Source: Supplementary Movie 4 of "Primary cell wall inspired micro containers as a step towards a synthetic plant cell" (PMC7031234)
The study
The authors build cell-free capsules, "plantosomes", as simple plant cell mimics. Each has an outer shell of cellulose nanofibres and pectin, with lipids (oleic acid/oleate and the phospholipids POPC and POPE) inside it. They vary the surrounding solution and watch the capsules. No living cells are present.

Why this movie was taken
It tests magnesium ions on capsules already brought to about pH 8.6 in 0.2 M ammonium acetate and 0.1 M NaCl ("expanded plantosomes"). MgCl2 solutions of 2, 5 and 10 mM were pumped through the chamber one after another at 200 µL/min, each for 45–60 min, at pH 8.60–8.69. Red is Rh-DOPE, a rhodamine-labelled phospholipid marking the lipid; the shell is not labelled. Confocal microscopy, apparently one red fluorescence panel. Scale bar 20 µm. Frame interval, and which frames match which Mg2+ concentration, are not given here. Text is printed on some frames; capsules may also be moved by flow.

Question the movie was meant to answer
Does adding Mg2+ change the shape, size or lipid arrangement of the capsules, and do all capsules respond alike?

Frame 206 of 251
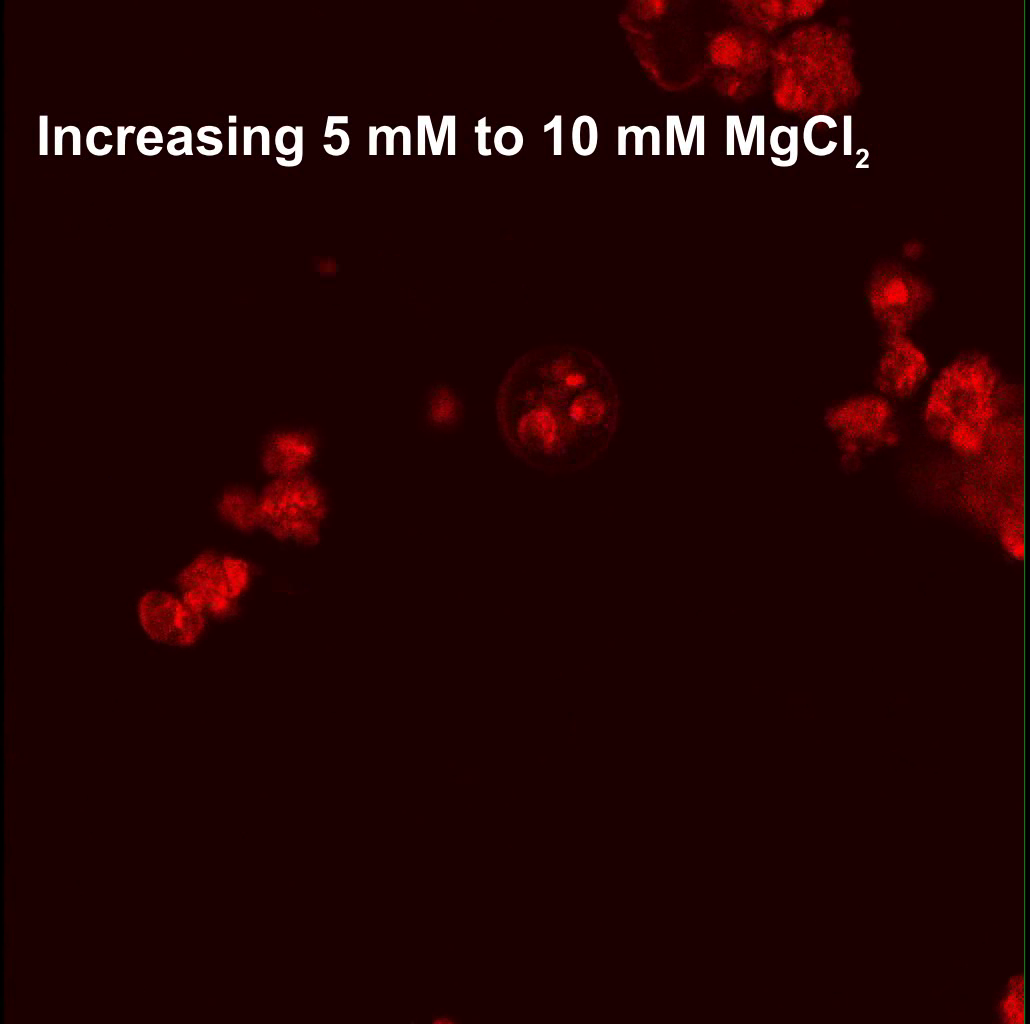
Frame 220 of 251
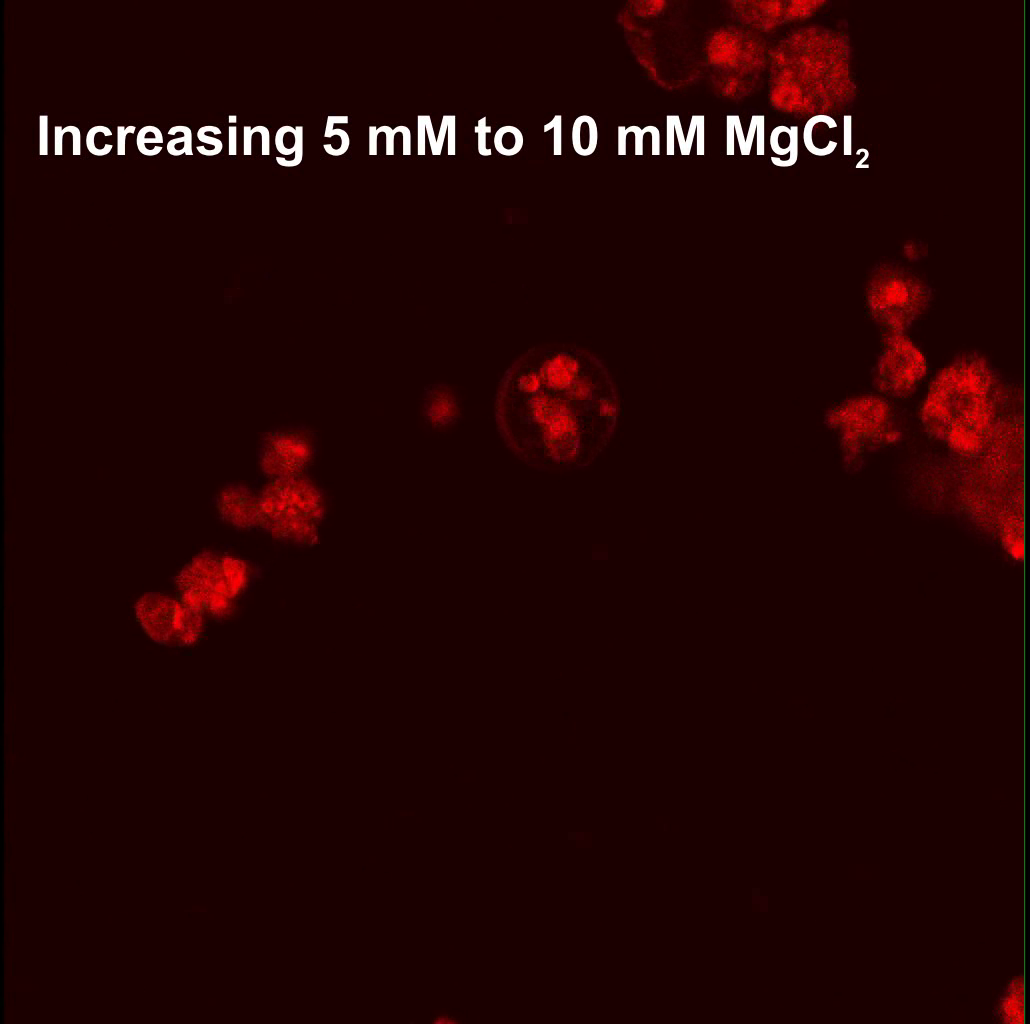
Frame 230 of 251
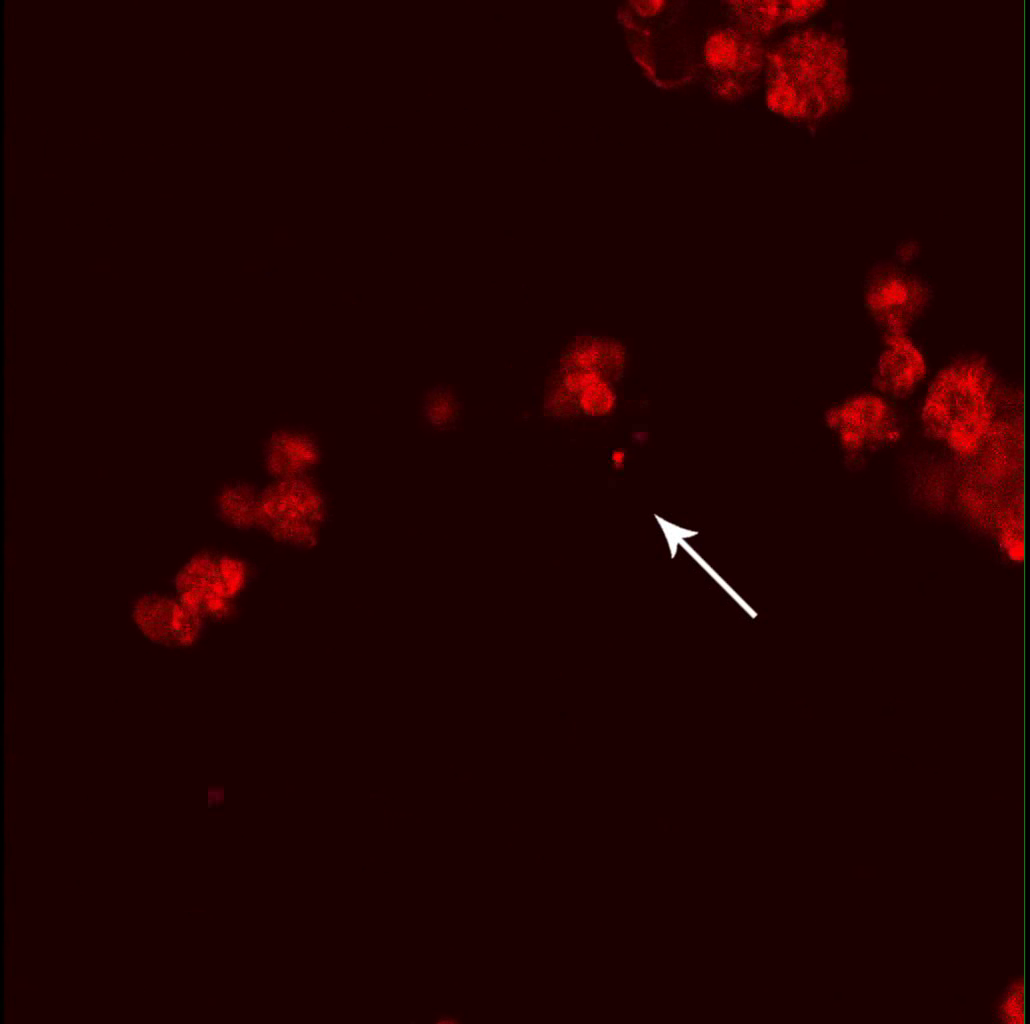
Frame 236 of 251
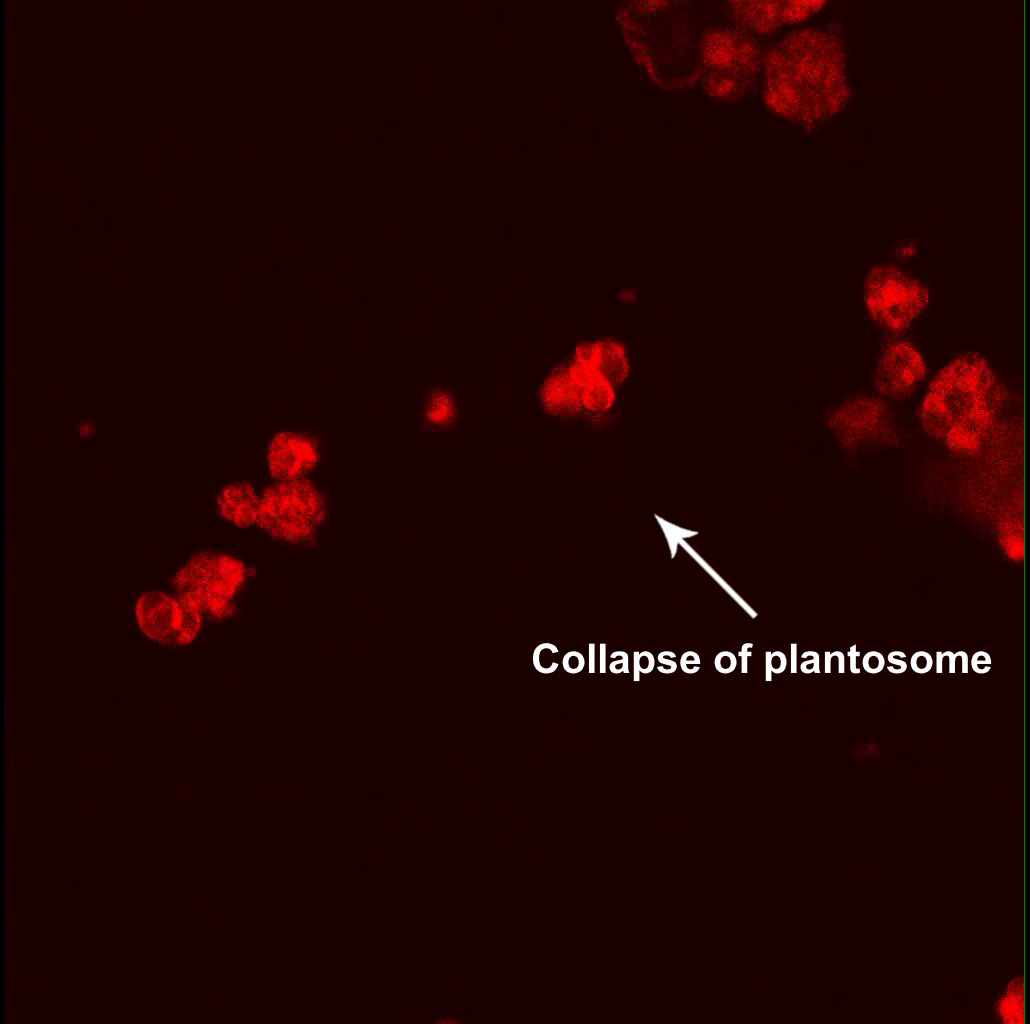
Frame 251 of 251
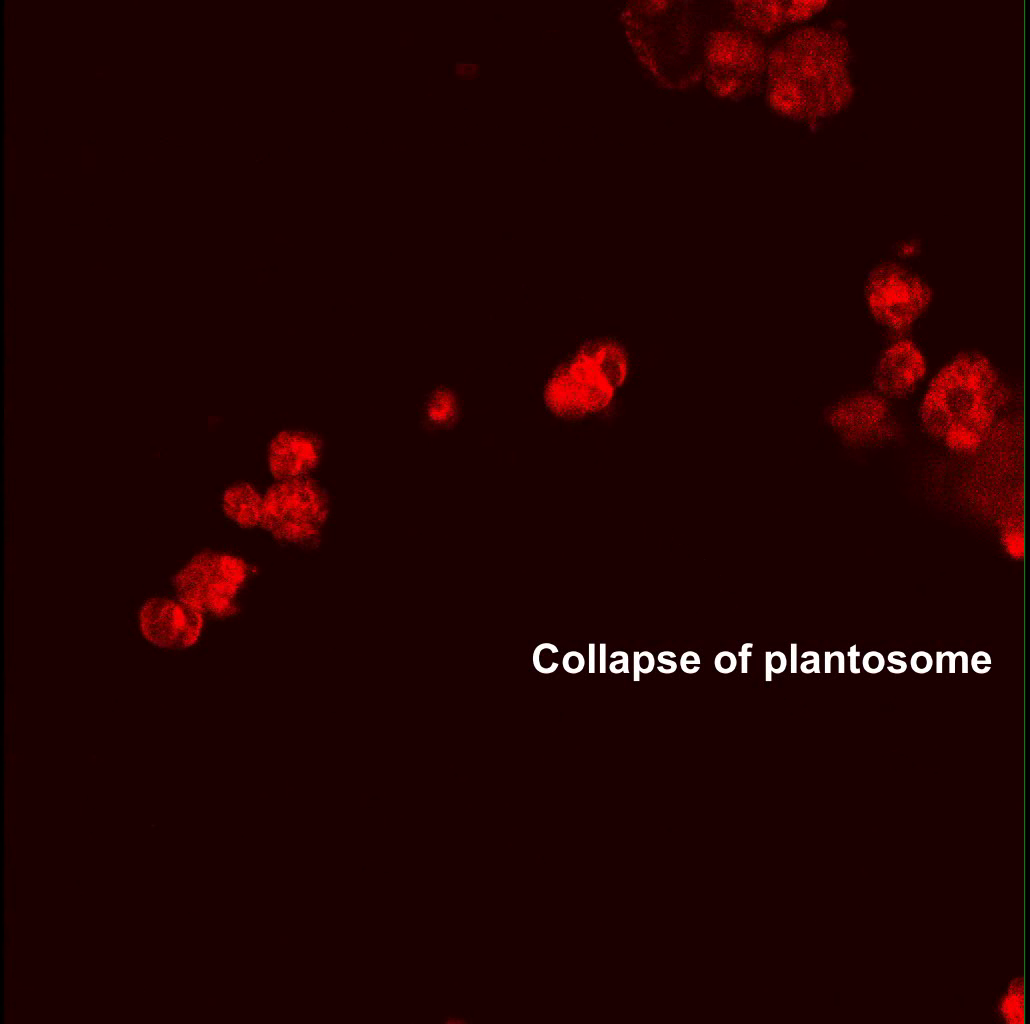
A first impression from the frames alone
The collapse is off-centre: the contents retract to one side and stay there. Seen: between frames 229 and 230 the round boundary, about 12 µm across, is lost. The lipid reappears as a cluster of about 10.5 by 7.5 µm, its centre about 4 µm from the old centre and lying largely within one side of the old outline. The lone small capsule beside it does not move, so this is not a stage shift, and the cluster then stays put through frame 251. If the cluster is a solid of revolution about its long axis, roughly two thirds of the enclosed volume went in one frame step. Inference: a leak or uniform osmotic shrinkage should close in around the centre, whereas a boundary that tears away and recoils to a wall attachment should end off-centre and fixed. The shift is also not toward the direction in which loose capsules drifted in frames 43-94, which weakens simple flow drag as the cause, although flow direction at frame 230 is not established. The end position may mark where the capsule was anchored to its shell or the floor.

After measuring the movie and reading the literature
Plant-cell-like capsule collapses to one side
In the one collapse caught on film (1 of 1), a lipid-filled capsule in 10 mM magnesium lost its round outline within one frame and its lipid ended as a clump 4.4 µm off centre, partly outside the old outline, where it stayed; why it went to that side was not tested.

What caused the collapse to go to one side was not tested: the shell is unlabelled, there is no z-stack, and only one collapse is seen live (1 of 1). What follows is a measurement of that event.

The capsule labelled 'stable' survived 2 and 5 mM Mg2+ as a round boundary containing moving lipid clumps. Its outer-edge diameter stayed at 14.0 µm, SD 0.06 µm, until frame 229. In frame 230 the boundary is gone and the lipid is a 10 x 7.5 µm cluster, 4.4 µm up and right of the old centre, where it remains to the end. Static neighbours did not move with it. In the 104 frames before, the lipid centroid was never more than 1.25 µm off centre. The off-centre collapse is real.

Two corrections to the reader follow. About a fifth of the cluster lies beyond the old outline, by up to 3 µm, so the lipid did not simply retract inside the capsule. And the frame step is probably about 40 s, judged from 78 frames and 45-60 min per solution (inference), so recoil was not witnessed and a central collapse followed by movement is not excluded.

Specks, nearly absent near the capsule for over a hundred frames, appear beside it in frames 230-234, as fragments would. The circle also made its two largest steps of 103 just before collapse, 0.22 µm down-left and 0.52 µm up-right, along the later collapse axis. Against this, the right edge did not shift, and smaller earlier steps lay near the same axis. Specks drift mostly leftward afterwards, but only in 8 of 15 pairs, so flow drag is weakened, not ruled out.

The best reading is rupture of a capsule held on or below its up-right side. The cluster and the stationary lone capsule sharpen together on refocus, consistent with a shared surface. Counting against it, a sphere's floor contact should lie under its centre. The main rival is ejection through a one-sided break, as in Supplementary Fig. 11b during expansion; there the wall stayed fluorescent, while here none is visible by eye. I did not measure leftover rim signal.

The paper reports the collapse and labels it in the movie; I did not find its position or direction discussed. Bursting vesicles are known to fail abruptly and to gather lipid at the pore rim, so an off-centre remnant is an ordinary kind of outcome. No other movie contains a Mg2+ collapse. Many capsules with a labelled wall, imaged about once a second under known flow, would decide.

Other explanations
1. One-sided ejection of lipid through a broken wall (about 33%). For: protrusion beyond the old outline; Supplementary Fig. 11b shows a lipid mass beside a broken wall. Against: there the emptied wall stays fluorescent; here no rim is visible by eye at 5x gain.
2. Central collapse, then rolling, settling or a local flow kick before the next frame (about 17%). For: one frame is probably about 40 s (78 frames, 174-251, against 45-60 min per solution; inference), so this is not excluded. Against: immediate arrest, and specks drifting mainly leftward. That last evidence is weak: 8 of 15 pairs, the rest spread up and down, specks at unknown height, and chance pairs in 174-229 are also skewed leftward.
3. Uniform osmotic shrinkage about the centre (about 3%). Against: constant diameter, 4.4 µm offset.
4. Stage shift, splice or refocus (about 2%). Against: static neighbours; no whole-field jump at 229-230 like those at the splices 61, 73 and 95.

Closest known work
Nearest: PMC7031234 (opened), the source: the collapse itself and, in Supplementary Fig. 11b, one-sided release under expansion. Left as new: the measured offset and permanence of one Mg2+ collapse, the debris and the possible forerunner.
PMC8188222 (passages opened): charged giant vesicles burst by pore expansion and collapse into tubules; electric pulse or detergent, no wall, ions stabilise.
PMC11481189 (passages opened): vesicle explosion with lipid gathering in a bright spot at the pore rim; oxidation, no wall, no Mg2+.
PMC4844282 (passages opened): plasmolysis with membrane kept linked to the wall; living cells, osmotic, reversible.
PMC4802160, PMC10949909 (abstracts only): Mg2+ destabilises fatty-acid membranes; no geometry.

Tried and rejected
First circle fit locked on interior vesicles; its 5.8 µm offsets are discarded for the outer-edge fit. Fits near frames 107-115 are biased upward, so step statistics start at 126. Integrated fluorescence (543-644 before refocus, about 740 after) cannot give lipid loss: focus changed and the display saturates. A long-standing tether axis is not claimed: earlier steps have SD 0.037 vs 0.028 µm. Slow drift over frames 128-228 is uneven (chain -6.3, lone -5.5, right group -0.15 px in x), so neighbours are not a perfectly rigid frame, though far below the 41 px offset. An 'upstream' claim was dropped from the headline because the speck evidence is thin and the loose capsules in frames 43-94 moved in another direction, mainly down.

